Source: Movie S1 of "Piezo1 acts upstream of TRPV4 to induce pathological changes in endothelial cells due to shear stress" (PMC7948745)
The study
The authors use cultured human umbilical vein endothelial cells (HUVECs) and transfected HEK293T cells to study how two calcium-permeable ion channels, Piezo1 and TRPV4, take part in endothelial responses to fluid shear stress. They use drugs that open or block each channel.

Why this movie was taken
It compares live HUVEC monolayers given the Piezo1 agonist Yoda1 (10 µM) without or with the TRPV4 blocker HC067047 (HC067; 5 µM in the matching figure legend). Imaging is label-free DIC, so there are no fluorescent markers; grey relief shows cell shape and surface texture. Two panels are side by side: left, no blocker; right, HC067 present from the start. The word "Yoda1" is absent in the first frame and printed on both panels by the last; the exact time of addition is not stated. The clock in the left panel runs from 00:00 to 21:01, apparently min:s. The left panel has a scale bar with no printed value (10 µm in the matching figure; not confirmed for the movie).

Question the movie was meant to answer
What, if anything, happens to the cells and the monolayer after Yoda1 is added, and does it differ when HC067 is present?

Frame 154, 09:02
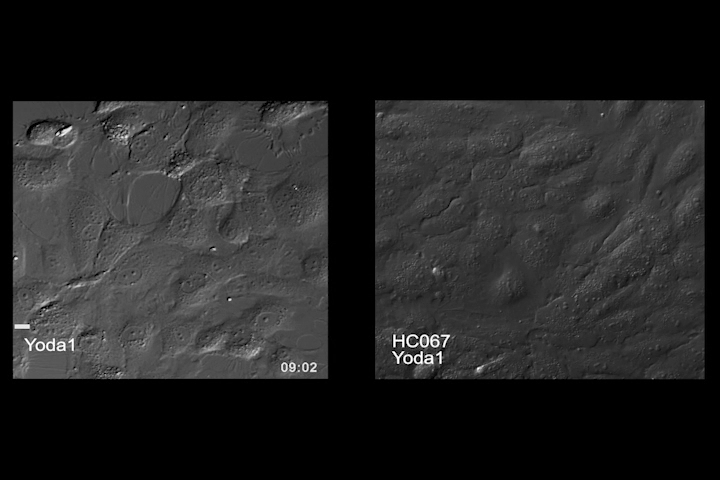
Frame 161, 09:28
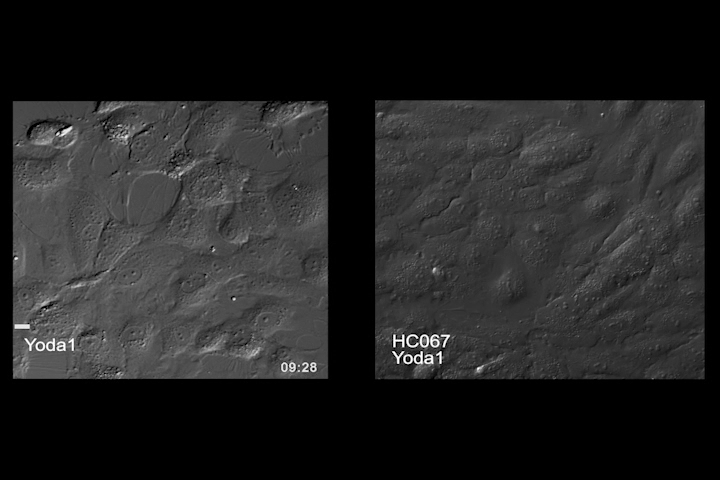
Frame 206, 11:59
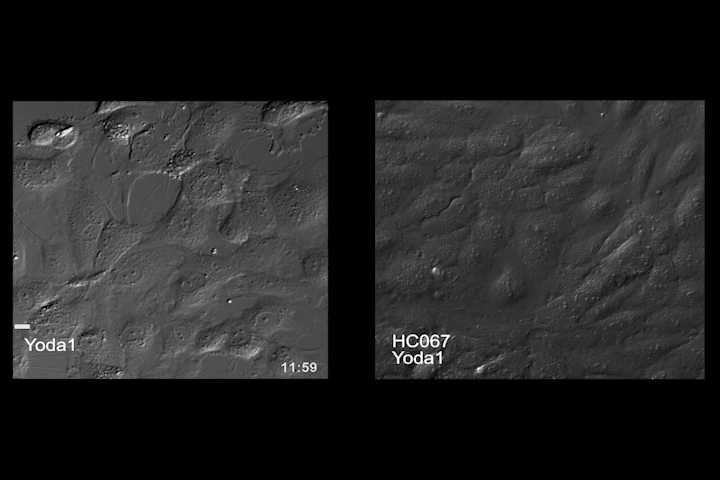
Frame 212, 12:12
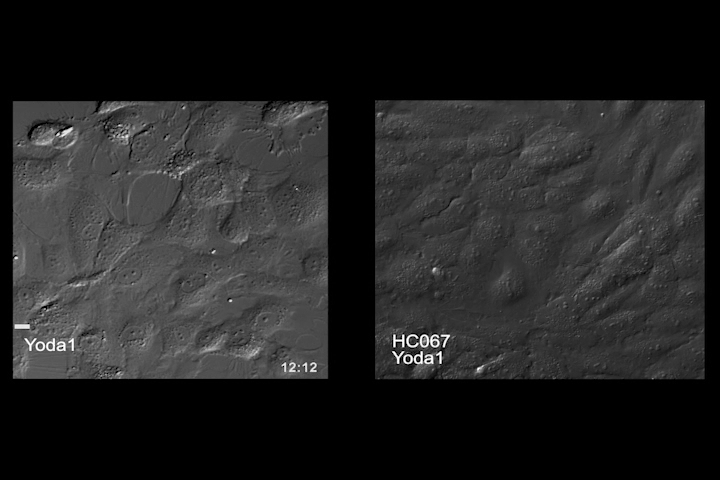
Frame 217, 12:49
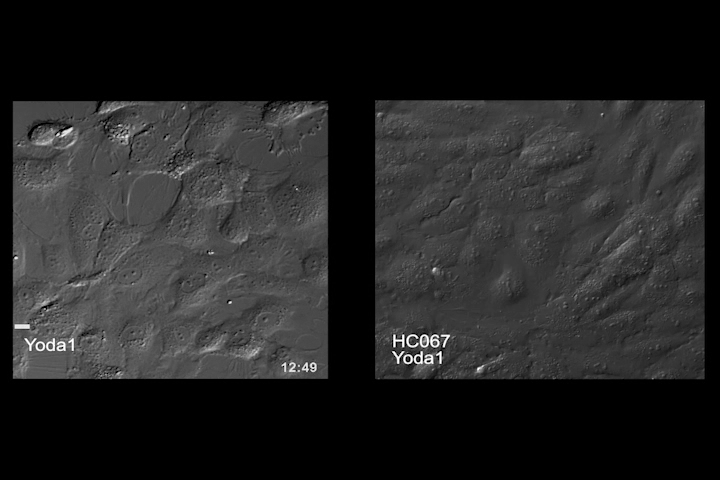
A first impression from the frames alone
A raised fold turns into a grape-like cluster of round bodies after the gap has nearly stopped growing. The cell edge at this corner is a fold through the fast opening. By about 08:12 it is a patch of separate rounded grains, which loosens but persists to 21:01. The gap stopped growing at about 07:20, so this change largely follows opening and is not simply its leading edge. It occurs clearly at this one corner and not around the rest of the smooth rim. Slack membrane left by retraction could pearl into vesicles or form blebs. In other cells, sustained calcium entry can activate lipid scramblases such as TMEM16F and promote blebbing or membrane shedding; that link here is a guess. Bunched organelles in a retracted edge are the simplest alternative.

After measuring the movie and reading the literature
Some retracted cell edges become beaded
In one field of blood-vessel cells given the Piezo1-opening drug Yoda1, a smooth ridge beside a gap, the gap's upper rim and one edge of a second retracting cell became beaded over several minutes; what the beads are cannot be told from this movie.

First, what cannot be known here: there is one field per condition, no other movie, and no label for membrane, organelles or actin. What the beads are, and whether TRPV4 matters, are untested.

What is seen: when Yoda1 opens Piezo1, cells in this endothelial sheet pull back and a rounded gap opens. Beside its upper right corner lies a fold that was there before the drug. Its relief keeps one direction (coherence 0.71-0.75) to frame 123, drops to 0.58 by 09:02 and ends at 0.34; the upper fold follows later. An along-fold measure agrees. The nearby rim had stopped by about 04:37 and the top rim by about frame 99, so at this corner beading follows retraction by a couple of minutes or more. Drift is negligible. Early frames are soft, which may hide early grains, but sharpness had nearly levelled off before the change and artificial blur does not restore the fold.

The scope needs correcting both ways. Beading is not confined to one corner, but neither is it general: 3 of 10 edge patches lose direction clearly, namely the corner, the upper rim and one side of a cell at top right. Left and right rims become smoother. Beading is visible at 2 of the authors' 5 marked sites. In the HC067 field 0 of 346 oriented tiles change comparably, but nothing retracts there, so this shows no separate TRPV4 effect.

Evidence on identity is mixed. Corner spots survive less often over 56 s (75%) than spots in four comparison patches (82-91%). Yet their lifetimes are similar, only 6 of 59 tracks swell and fade like blebs (1 of 78 elsewhere), some spots were present from the start, and apparent width is the optical limit. I put blebbing at about 40%, bunched organelles at 30% and actin clumps or scalloping at 20%; the paper shows peripheral F-actin clusters after Yoda1. Lipid scrambling remains a guess drawn from other cells.

The paper reports retraction and gaps, not beads, in the passages read, but its Figure 6F prints the same field, with the granular corner visible at 20 minutes. The nearest opened paper shows endothelial contraction followed 2-10 minutes later by blebbing after a microtubule drug. What is left as new is a similar-looking, local, unidentified sequence after Yoda1. Another paper's abstract says Yoda1 reduces blebbing in a cancer line, which counts against the bleb reading.

Verdict: a real but small, one-field observation of modest interest. A membrane dye with an organelle marker would decide.

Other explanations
1. Organelles or vesicles bunched in a piled-up retracted edge, about 30%. FOR: spots along the fold at f3-7 and edge at f23-39; same spot width; lifetimes like perinuclear granules. AGAINST: coherence is flat to f123 though sharpness had nearly levelled off; lower 56 s survival than perinuclear granules.
2. F-actin clumps, ruffles or scalloped attachment points, about 20%. FOR: peripheral actin clusters 10 min after 10 uM Yoda1, reduced with HC067; top-right margin is scalloped. AGAINST: actin not imaged here.
3. Pearling of retraction fibres, about 5%. FOR: tension jumps pearl membrane tubes. AGAINST: the lines crossing the gap are not visibly beaded.
4. Focus, drift or compression as the whole cause, about 5%. AGAINST: drift <=0.15 px, neighbouring edges sharpen while the corner loses direction. Early softness may still hide grains before about f60.
TMEM16F scrambling is a possible cause of blebs, not a separate appearance. FOR: ionophore-treated T cells, TRPV4 coupling in trophoblasts. Nothing here tests it, and grains persist rather than visibly leave.

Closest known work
NEAREST, opened: PMC7339229, human endothelial cells including HUVEC contract within 5 min of a microtubule drug and bleb 2-10 min later. Same order and similar delay; differs in trigger, proven and widespread blebs. Left as new: a similar-looking local sequence after Yoda1, beads unidentified.
PMC7948745, source, opened: same field, retraction and gaps only.
PMC13613767, opened: Yoda1 contraction and gaps in live brain endothelium; no beads in passages found, its movies not seen.
PMC6345885, opened: ionophore, TMEM16F, membrane shedding in Jurkat cells.
PMC9236608, opened: TRPV4-TMEM16F in trophoblasts.
PMC9950420, opened: swelling of retraction fibres.
PMC10502313, opened: Yoda1 vesicles from red cells, measured range 50-330 nm, much smaller.
PMC7845413, opened: TRPV4 agonist damages HUVEC monolayers over 24 h.
PMC9016622, abstract only: Yoda1 REDUCES thrombin-induced blebbing in breast cancer cells, against the bleb reading.

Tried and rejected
'Only at this corner': rejected. 'All retracted edges bead': also rejected, 3 of 10 patches. Bleb-cycle test: 6 of 59 versus 1 of 78 tracks, weak. Spot lifetime: no difference. Spot counts and plain texture strength: corner rises mainly before f100, alongside whole-field sharpening. Automatic gap area: unstable. Bead size: resolution-limited. Whole-patch correlation over time: not decisive. Drift or blur as the whole cause: rejected.

